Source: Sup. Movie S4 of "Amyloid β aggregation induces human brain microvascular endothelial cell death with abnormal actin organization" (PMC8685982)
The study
The authors add amyloid β (Aβ42), the peptide deposited in vessel walls in cerebral amyloid angiopathy, to cultured human primary brain microvascular endothelial cells (hBMECs). They follow Aβ and the cells together by time-lapse microscopy, using a small amount of quantum-dot-labelled Aβ (QDAβ) as a fluorescent tracer.

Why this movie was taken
It shows hBMECs on gelatin-coated glass with 5 µM Aβ42 and 30 nM QDAβ, the lowest Aβ dose among the paper's Aβ movies (others use 10 or 20 µM). The two panels appear to be the same field: left, transmitted light (grey), showing the cells; right, QDAβ fluorescence (red), reporting where labelled Aβ is, with aggregates seen as concentrated signal. There is no separate cell stain. Inverted widefield microscope, 20× objective, 37 °C; one frame every 10 min. The printed clock (h:min) runs from 13:40 to 24:00, presumably counted from Aβ addition. Scale bar 50 µm. A white arrowhead added by the authors marks a site of interest.

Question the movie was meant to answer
How do the shape and movement of endothelial cells change over time at this Aβ dose, if at all, and how does this relate to where the Aβ signal is?

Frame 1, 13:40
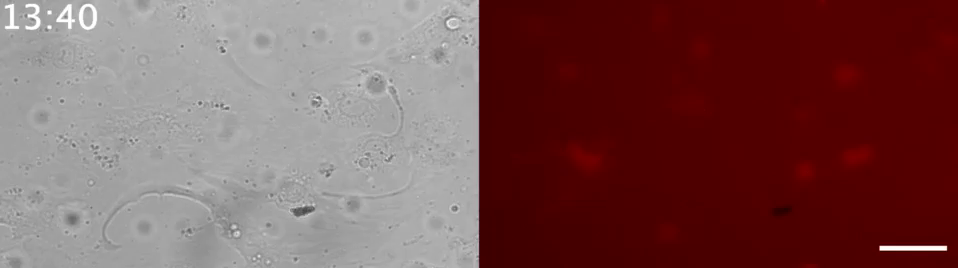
These are human brain microvascular endothelial cells, which in vivo line the brain's capillaries as a thin, tightly joined sheet and contribute to handling Aβ at the blood–brain barrier. On gelatin they attach through integrins, spread by actin-driven protrusion and move by balancing adhesion against actomyosin contraction. Aβ42 self-assembles into oligomers and fibrils that can bind cell surfaces or be endocytosed. The experiment asks whether 5 µM, the lowest dose among these movies, disturbs shape and movement, and whether any change follows where Aβ collects.

Nearly 14 hours in, assuming the clock starts at Aβ addition, most cells are still flat and well spread, so thin that their bodies barely contrast with the glass and granules mark their central regions. Smooth, concave edges, including a broad arch in the lower part of the field, suggest margins held under tension between adhesions, though one frame cannot show whether they are advancing or retracting.

QDAβ is mostly diffuse, with a few soft patches. Several coincide with granule clusters in the cells, which fits Aβ gathered on cells or in endolysosomes; widefield imaging cannot separate the two. No extensive aggregate coat is evident, and the cells show no general rounding or collapse.

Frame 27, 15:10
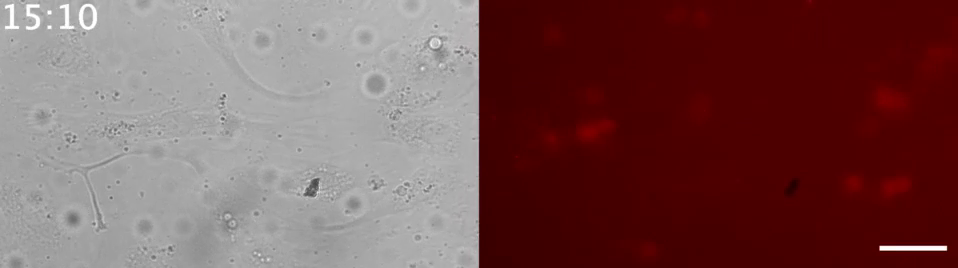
These endothelial cells are actively migrating, and much of the Aβ travels with them while it slowly builds up. On the right, one granular cell pushes out a broad, rounded front and moves away from the field's centre. The QDAβ patch over it shifts nearly 40 µm in 90 min. A neighbouring pair of patches moves a similar distance along with the granule clusters beneath it. This argues against Aβ fixed to the gelatin there and favours Aβ on or inside the cells; the dark granules may even be aggregates themselves.

The arched margin on the left, below an elongated granular cell, is retracting: its top withdraws toward the granular region while its foot stays in place. The curve becomes a taut limb, then a thin three-armed process, as expected if actomyosin contraction pulls against a persistent adhesion.

The QDAβ above this edge changes from a crescent to an elongated streak with a second patch beside it, and stands out about 50% more above its surroundings than at 13:40. The diffuse background falls slightly, so Aβ is accumulating or being gathered here, still without an extensive coat or visible rounding.

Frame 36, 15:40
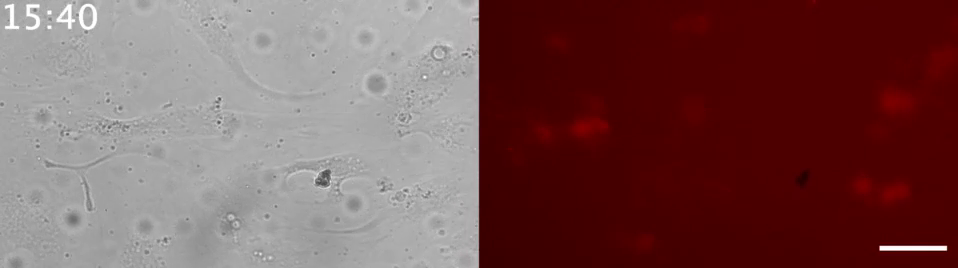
Contraction now outpaces spreading in several cells, and adhesions are giving way. The three-armed process on the left holds its foot until about 15:20, then draws it in by roughly 15 µm, shortening the lower arm. The adhesion that earlier resisted the pull has therefore released, as in ordinary tail retraction.

The cell under the dark particle, previously almost too flat to see, develops concave margins on both sides and a contrasty, probably thicker body. The particle shifts about 10 µm, mostly in the last 10 minutes, which suggests it sits on the cell and is carried by it. The elongated cell on the left also looks narrower and sharper-edged, while a concave edge appears beneath the migrating cell on the right.

The contracting particle-bearing cell has no distinct QDAβ patch of its own, and patches elsewhere shift only slightly without obvious brightening. Local visible Aβ accumulation therefore does not explain this contraction. Diffuse Aβ could contribute, but so could normal migration cycles.

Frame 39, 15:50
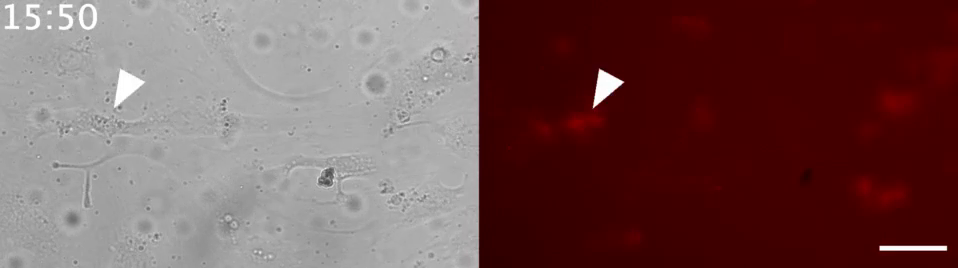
Contraction continues in the same cells, and the authors' arrowhead now marks one end of the elongated cell on the left. The granules there coincide with the brightest QDAβ patch, which moves only about 6 µm. No sudden build-up occurs in these 10 minutes, but the patch has been gaining gradually: it now stands out roughly 1.7 times as much above its surroundings as at 13:40. The granular body runs on without a visible boundary from the marked end to a second granule cluster, so this is most likely one long cell. That far cluster shifts roughly 8 µm away from the marked end with its faint QDAβ patch, an early sign that the cell is being drawn out.

The three-armed process below draws in its left tip by about 7 µm, leaving a small knob, while its foot moves only slightly. Its adhesions are therefore yielding one at a time. The particle-bearing cell becomes more compact, and its concave margin narrows to a thin strand, probably membrane tethered at an old adhesion. The migrating cell on the right also tapers its lower edge, like a retracting tail. Cells with and without distinct patches contract.

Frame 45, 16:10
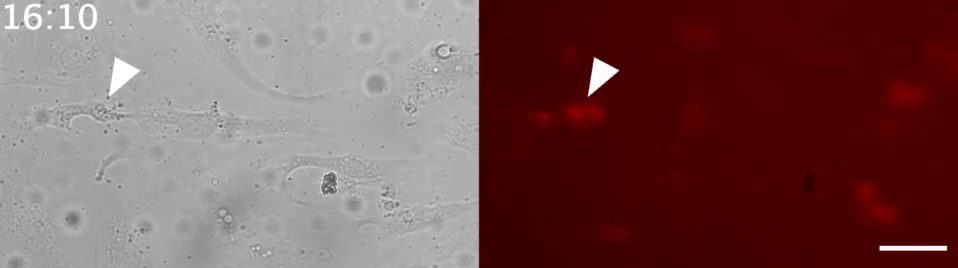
Adhesions keep failing one by one, so tension that had been held is now turning into movement. In the three-armed process, the left arm goes first, gone to a stub by 16:00. The lower foot holds until then, lets go and recoils by about 20 µm in the next 10 minutes, leaving a short hook.

The migrating cell on the right pulls its tapered tail in toward the body while its main QDAβ patch advances about 10 µm, the coupling of rear release to forward movement expected in ordinary migration.

The marked end contracts further: its lower margin arches inward beneath the granules and a narrow waist forms, beyond which the same cell continues as a flat granular sheet. Its QDAβ patch moves about 7 µm with the granules, resolves into two lobes and gains slightly over its surroundings, continuing the slow build-up. The particle-bearing cell, by contrast, looks longer than before, suggesting that it is partly re-extending. Contraction therefore seems reversible in at least one cell, rather than an early collapse.

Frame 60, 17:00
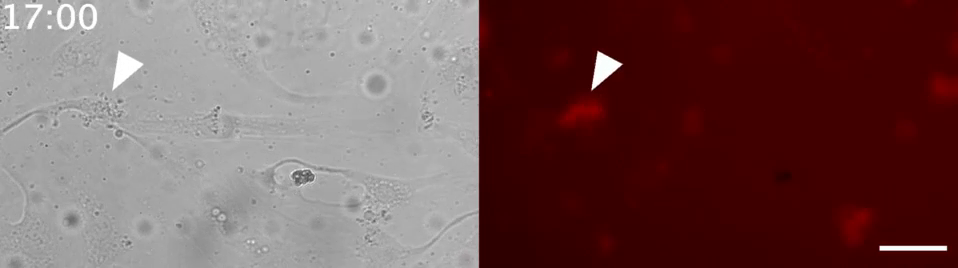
The marked end of the elongated cell has thinned and is gathering its contents, while the rest of the cell stays a flat sheet joined to it by a narrow waist. By 16:40 the far side of the marked end is an arched cable that runs out of the field, apparently still anchored beyond it, and the granules pack into a compact cluster. The small QDAβ patch to the left travels about 15 µm to the main patch and nearly fuses with it by 17:00. Gathering of cargo explains part of the stronger signal, but the combined patches also gain about 30% in total signal, so net Aβ accumulation is likely too.

The hook left by the three-armed process shortens to a knob on a stalk reaching this cluster and is reeled in, so it was probably the same cell's own process.

The particle-bearing cell thins into a strand that loops around its particle, running back to its own granular body, so its re-extension was not regained spreading. The pair of QDAβ patches nearby also draws together, while the migrating cell's patch advances about 30 µm: motility persists alongside contraction.

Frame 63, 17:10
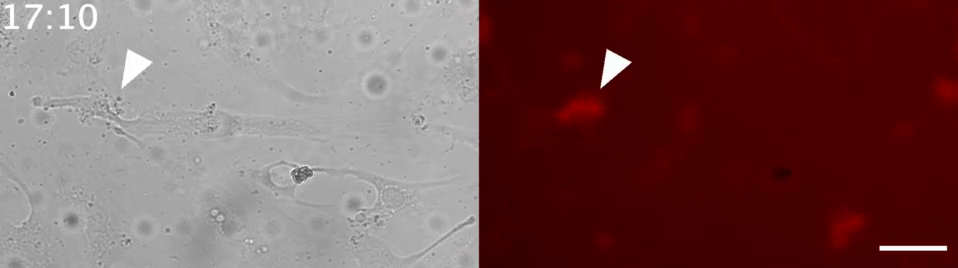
The marked end has lost its last long anchor on the left. At 17:00 its arched cable still ran out of the field. By 17:10 it is a short, straight limb ending in a blunt knob, so the end has recoiled at least 25–30 µm within one frame. This supports the earlier inference that the cable was held under tension by a distant adhesion. Such a quick recoil, with the end balled up, fits adhesion failure better than gradual withdrawal.

The granule cluster and its QDAβ patch barely shift, so remaining attachments, or the rest of the cell still joined on the other side, probably hold it. The patch does not clearly brighten in this step.

At the lower right, another edge that ran out of the field also becomes a straight, knob-tipped process, suggesting similar release without a distinct QDAβ patch at its tip. Nearby, the paired QDAβ signal and granules move together by roughly 7 µm, while the particle-bearing cell's loop tightens. Release is therefore happening in several places without visible Aβ build-up at the failing edges.

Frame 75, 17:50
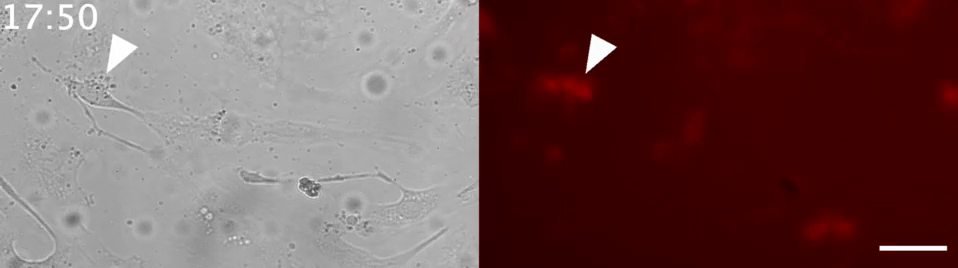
The marked end is now pulling away from the rest of its cell. Its recoiled limb is absorbed within 10 minutes, and a thin process then points away from the trailing strands. The granules and QDAβ patch move about 15–20 µm that way, fastest in the last 10 minutes, while a curved, continuous margin still joins them to the flat sheet. The lower strand's far foot stays put, opening a gap between strand and tail, as expected of an adhesion that outlasts the traction. The patch stretches into several lobes; its peak hardly changes, although the bright area grows a little.

The particle-bearing loop opens, arches, then pulls straight by 17:40, so it is probably back under tension. It runs into the granular body beside it, and is probably that cell's process.

Below the marked end, an almost invisible flat cell appears to migrate toward it. A small QDAβ patch moves roughly 70 µm with its granules, so fast locomotion remains possible. Near the lower left corner, an arched margin thickens into a hooked cable without a distinct patch, so retraction does not always need visible Aβ.

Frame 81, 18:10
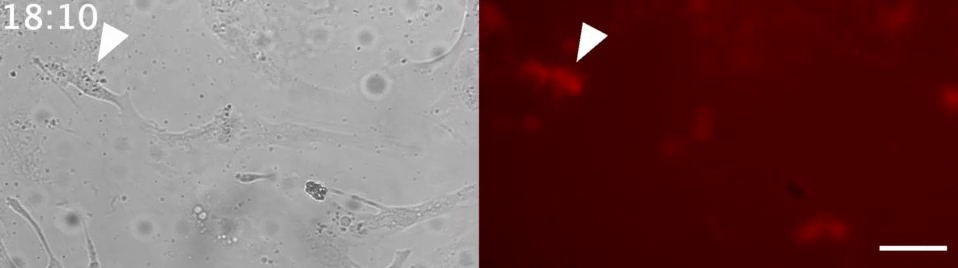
The lower strand's anchor has now failed, and the elongated cell is left as two masses joined by a narrowing bridge. The strand is lost by 18:00, leaving only fine straight lines, probably retraction fibres or residual tethers. The marked end and its QDAβ patch advance about 10 µm, the leading lobe further than the trailing one, and the patch gains only slightly over its surroundings. Between the marked end and the main body, a sharp concave margin appears and runs continuously from one to the other, as expected of a single cell stretched between two holds; two tightly joined cells cannot be excluded.

Below, the small QDAβ patch jumps nearly 30 µm by 18:00, then pauses: this flat cell moves in bursts.

The particle-bearing strand loses its bend and runs directly into the granular body beside it, strengthening the view that it is that cell's process. At the lower left, the hooked cable's upper end recoils into view as a blunt knob, and a new taut arch appears at the upper right. The recoiling cable has no distinct patch, so retraction does not consistently track visible Aβ.

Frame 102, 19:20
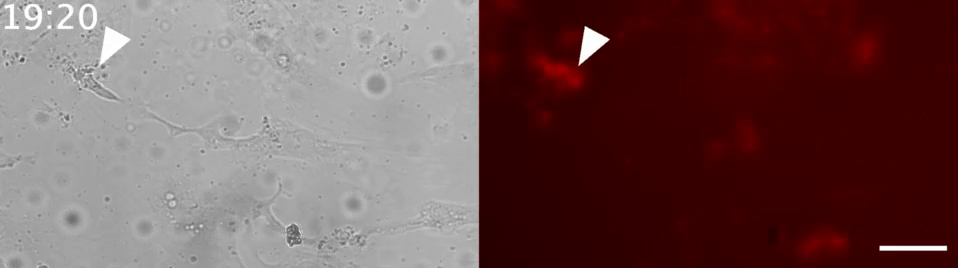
The elongated cell is being stretched between its Aβ-laden marked end and its moving main body. The body's granules and faint QDAβ patches shift about 35 µm away, while the nearer lobe of the marked patch stays within about 5 µm, as if that end were held. The bridge between them draws into a thick cable by 18:50, thins, and by 19:20 is a tapered tail and a barely visible thread. The marked end also withdraws its leading process, mostly after 18:50, bringing its two QDAβ lobes together. Both peak and bright area of the patch grow by about a fifth or more, so gathering alone may not explain the gain and some new Aβ is likely.

The taut arch at the upper right loses an anchor by 18:20 and is drawn in over about 40 minutes, while a nearby QDAβ patch travels roughly 30 µm and a faint haze of Aβ begins to spread there. At the lower left, the knobbed cable withdraws from view. The particle-bearing process forks and arches, then shortens, so local re-extension still occurs. Below the marked end, the small patch reverses course. Retraction elsewhere occurs without visible Aβ at every edge.

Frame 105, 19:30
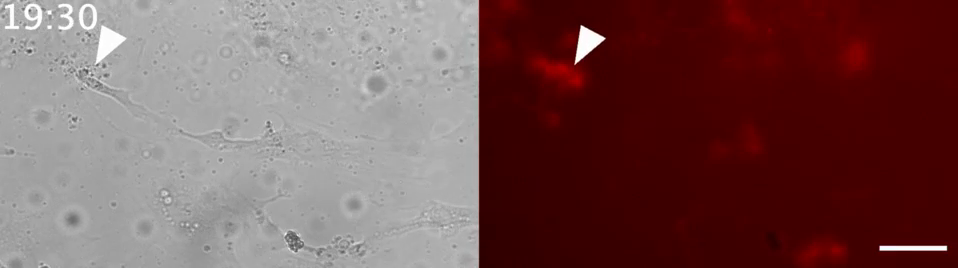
Membrane is shifting along the bridge between the marked end and the main body. Next to the marked end, a thin, broad web now reaches about 30 µm along the line of the earlier thread, while its granules and QDAβ patch hardly move. On the body side, the tapered tail tip withdraws by roughly 30 µm, although the body's granules and QDAβ shift only slightly. A faint strand still spans the gap. Because one side gains what the other loses along the same line, redistribution within a continuous bridge is the simplest reading; fresh actin-driven protrusion from the marked end is possible but need not be invoked.

The particle-bearing process lowers its upper arm. Below the marked end, the small QDAβ patch again shifts with its granules, by 6–7 µm. Fluorescence rises across the whole field in this one frame, including cell-free areas, and the marked patch gains nothing relative to its surroundings, so this step shows no new Aβ there. The upper-right haze does widen a little beyond the general rise. The cell has therefore not yet parted, and its thinned link remains mobile.

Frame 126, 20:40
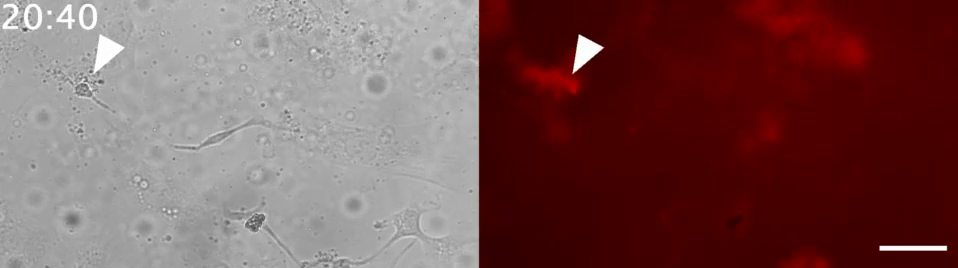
The elongated cell is cut in two. By 19:40 the web has merged into a continuous bridge, which thins to a straight, taut cable and holds through 20:10. By 20:30 it has parted, and by 20:40 a gap of about 50 µm lies between a short spike on the marked, Aβ-laden piece and a tapered tail on the main body. Recoil on both sides suggests that tension broke the link. The marked piece rounds up among its granules to about 12 µm across, probably a severed end rather than a whole cell, though no nuclear marker confirms this. Its QDAβ shifts only about 5 µm with little change in contrast, so it stayed held while the body pulled. A plausible reading is that aggregated Aβ helped anchor this end.

The body's stump gathers into a spindle-shaped tail. At the lower right, a cell contracts into a star with concave margins and no distinct QDAβ patch. At the upper right, patches merge and the clearly bright area grows about fourfold while the background stays nearly level, so Aβ is accumulating there, not only moving. The attached particle travels about 30 µm toward its process's far end.

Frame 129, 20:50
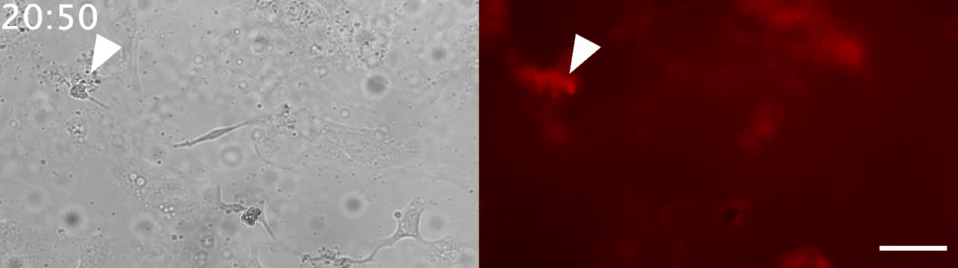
The particle-bearing process parts from the granule cluster at the lower edge. It reached that cluster at 20:40, but now ends as a short taper with a gap of roughly 25 µm, and its opposite arm swings upward. A link under tension has probably snapped or thinned below visibility, letting both shape changes happen together. QDAβ now shows beside the particle, so Aβ may be collecting on it or on the membrane around it.

The main body's spindle-shaped tail loses its kink and pulls straight while its left tip barely moves, suggesting that an intermediate adhesion released but the end anchor held. The body's QDAβ patch elongates and shifts slightly. The star-shaped cell loses its lower-right foot and draws in its left knob by over 10 µm, staying tethered to the granule cluster.

The marked fragment remains compact, moving about 4 µm with its QDAβ, which stands out slightly more as the overall fluorescence dips. No Aβ gathers at the edges that give way, so these releases do not need a visible deposit at the failing point itself.

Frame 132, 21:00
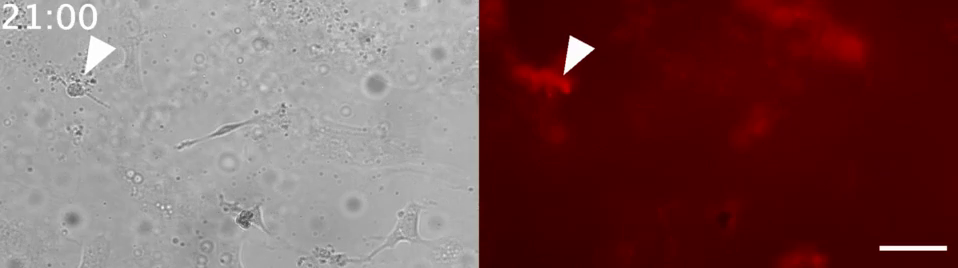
The freed particle-bearing piece is now gathering itself in. Its upper arm and its severed taper both shorten by about 7 µm, the particle shifts about 5 µm the opposite way from the taper, and a small webbed margin opens beside it. It still contracts, and perhaps protrudes, with no visible link to the granule cluster. It could be a small separate cell, or a detached fragment, which can stay contractile for a while.

The marked fragment creeps another 3 µm or so and rounds slightly, but its spike tip stays put, so the spike lengthens by roughly 5 µm like a tether still held at an old adhesion. Its QDAβ moves with it. The main body's tail shortens modestly from both ends, its thick midpart sliding toward the body's granules. The star-shaped cell shifts along its tether to the granule cluster, absorbing its side knob and broadening.

Background fluorescence rises again across the field without a distinct gain at the patches, so a fresh burst of visible Aβ does not explain these changes.

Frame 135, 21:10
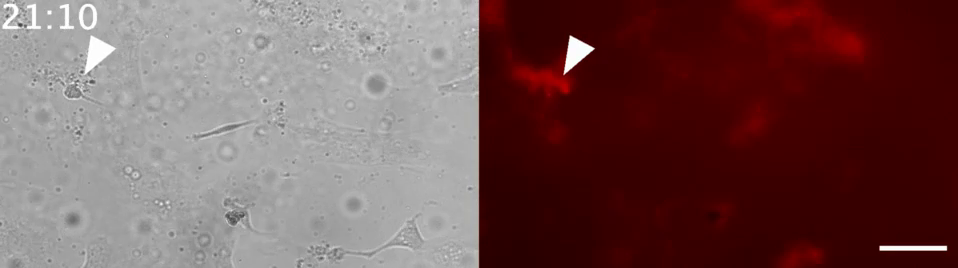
Anchors give way across several cells, and tension again turns into shortening. The tip of the main body's spindle-shaped tail, which had only been creeping, recoils about 12 µm in this one step. The thick midpart hardly moves and the neck disappears, leaving a straight, compact spindle. The body's QDAβ patch stays with the granules beyond the spindle's other end, away from the released anchor.

The particle-bearing piece loses its upper arm into its body, and its particle moves about 8 µm away from the remaining tail. The star-shaped cell loses its upper corner and sinks by roughly 10 µm into a triangle, while its tether to the granule cluster lengthens. Near the right edge, the faint margin of a very flat cell vanishes and a sharp, tapered process appears above it, possibly the same cell contracting.

The marked fragment changes little, its spike shortening slightly. Background fluorescence dips while the patches keep their positions, so these releases again occur without visible Aβ gathering at the failing edges.

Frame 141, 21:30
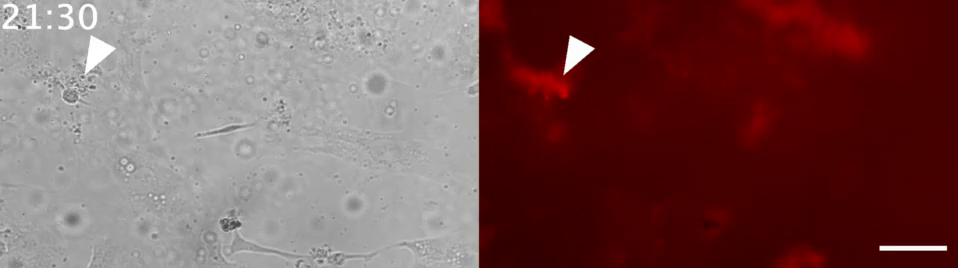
The particle-bearing piece is physically linked to the granule cluster again, so the separation at 20:50 was not final. A thin strand spans the former gap of about 35 µm by 21:20, and by 21:30 it is a broader band with a webbed base beneath the particle. A rapid protrusion may have re-made contact, or a tether too thin to see may have survived and taken up membrane.

Meanwhile the star-shaped cell sinks and loses its compact, contrasty body, leaving a thinner, curved extension along the same chain. It has probably flattened or passed material along its tether rather than contracted further.

Elsewhere retraction continues: the marked fragment's spike has almost vanished by 21:30, the main body's spindle-shaped tail shortens slightly, and the process at the right edge withdraws about 20 µm, mostly in the last 10 minutes. QDAβ stays with the granules, and the marked patch gains only a few per cent over its surroundings, so neither reconnection nor retraction follows a new local deposit.

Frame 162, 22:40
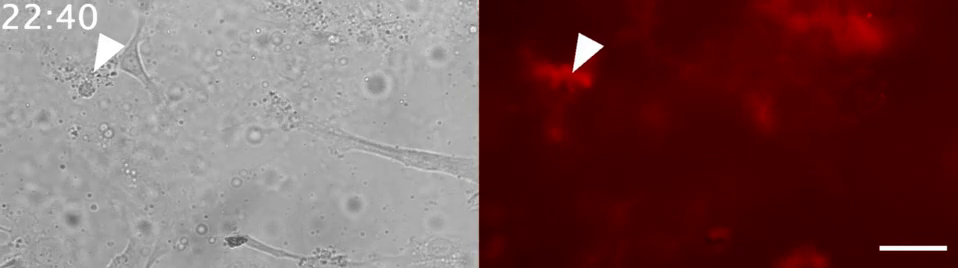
The main body pulls on its Aβ-bearing granule cluster from the far side. Its spindle-shaped tail collapses between 21:40 and 21:50 to a ragged stub, which is absorbed by about 22:30. From about 22:10 the broad sheet beyond the granules gathers into a thick cable running out of the field, narrowing fastest after 22:30. The QDAβ-bearing granules hardly follow, as if they are held in place.

Beside the marked fragment, faint edges become a three-armed, concave cell by 22:20–22:30, and one arm reaches the fragment's granules. The fragment travels roughly 15 µm toward this cell with its QDAβ, so it may be towed rather than crawling. Its contrast ends close to where it began.

At the upper right, peak signal rises by about a third and the brightest area more than doubles, so Aβ is clearly accumulating there. Signal at the attached particle also grows, and defocused clumps crowd the field in transmitted light, probably aggregates settling or floating.

The particle drops about 12 µm between 21:50 and 22:00 as the side limb is lost, leaving a straight strand that keeps its link. The former star-shaped extension becomes very flat, so spreading also persists locally.

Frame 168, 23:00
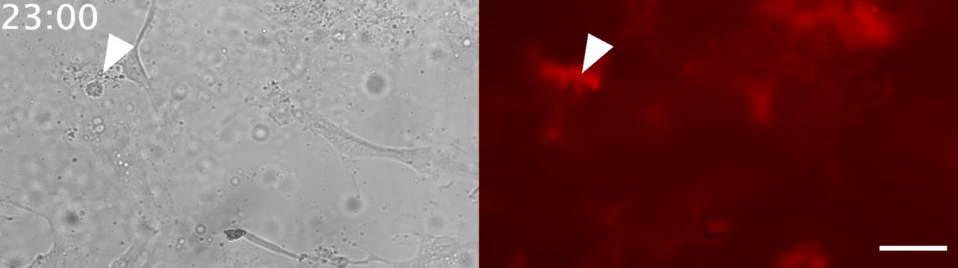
The main body's long cable slackens late in this interval. It is still thick and straight out of the field at 22:50. By 23:00 it is thinner, bowed and lower in contrast, ending in a broad, flared foot roughly 35–45 µm inside that edge, with faint flat granular material beyond. The end is flared rather than knobbed, and the granules and their QDAβ shift only slightly, so there is none of the recoil seen when other anchors failed. The distal part has more probably relaxed and flattened while staying attached.

The three-armed cell narrows into a taut strand as its lower foot draws in by about 10 µm. The marked fragment moves about 6 µm toward it, mostly in the last 10 minutes, and its QDAβ follows, which fits a fragment being pulled along. The smaller patch below does not follow, so the two groups of Aβ are separating.

At the lower left, a smooth, round-edged area expands about 20 µm into the field beneath a thin, taut rim. It could be a spreading front, but it looks more like a gap opening in a very flat cell. The particle-bearing strand stays straight and linked. The upper-right Aβ keeps gaining modestly.

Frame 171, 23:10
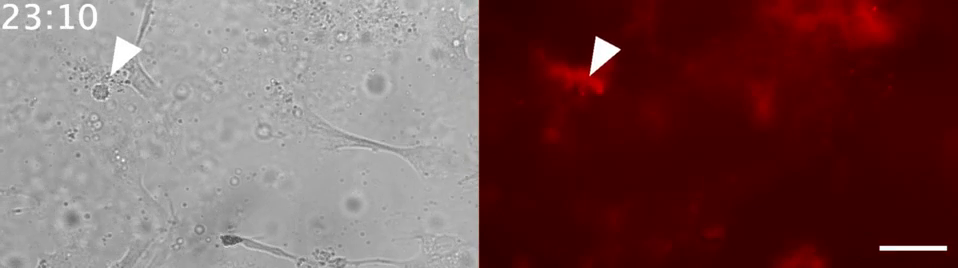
The contracting cells change shape again. The main body's cable narrows sharply and pulls straighter, with concave margins running into a flared end that still grips the glass. Tension has therefore returned on the same distal anchor. The QDAβ-bearing granules at the other end barely shift, so this cell is stretched between its spread body and its Aβ-laden end.

The round-edged area at the lower left is no longer bounded by a clear rim, so that change was brief or has flattened beyond contrast. Below the marked fragment, a thin arched margin appears in previously very flat material, suggesting newly raised tension. The flat extension beyond the lower granule cluster collapses into a straight tapered limb, while the particle-bearing strand thins and kinks slightly.

The marked fragment creeps another 5 µm with its QDAβ, leaving the smaller patch behind; the neighbouring strand's foot broadens. Background fluorescence dips, and no distinct Aβ gathers at the newly contracting edges.

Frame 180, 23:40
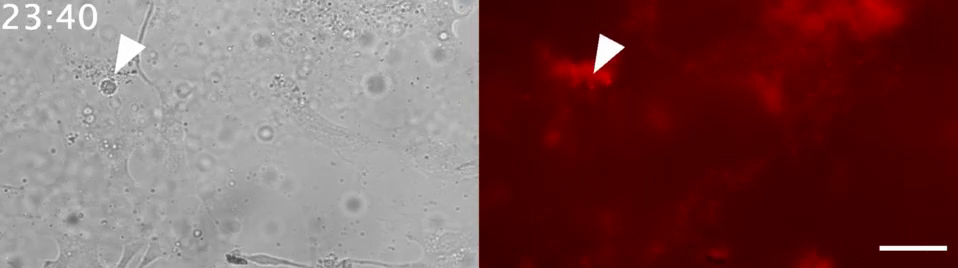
Spreading now takes over in the main body. Its cable loses contrast by 23:20 and by 23:40 is a broad, faint, stippled sheet still reaching toward the same distal region. Tension has probably eased while lamella re-forms, with adhesion retained. The same body has thus cycled through contraction and flattening, even after losing its marked end, which argues against irreversible collapse. Its main QDAβ patch stays near the granules.

The neighbouring three-armed cell's flared foot becomes a thin, bent thread, although the cable above stays sharp. Below, the arched margin gives way to rounded clear areas, and a limb draws back toward the lower edge by roughly 15 µm, mainly by 23:30.

The particle-bearing strand slides about 15 µm in that direction too, and a small, locally bright QDAβ patch moves with its particle, so Aβ is probably attached there. The marked fragment creeps about 7 µm with its QDAβ. The upper-right deposit levels off in brightness, but a fine, lacy band of QDAβ now traces from it across the lower middle of the field. This could be aggregate newly deposited along cells or glass, or deposit that has come into focus.

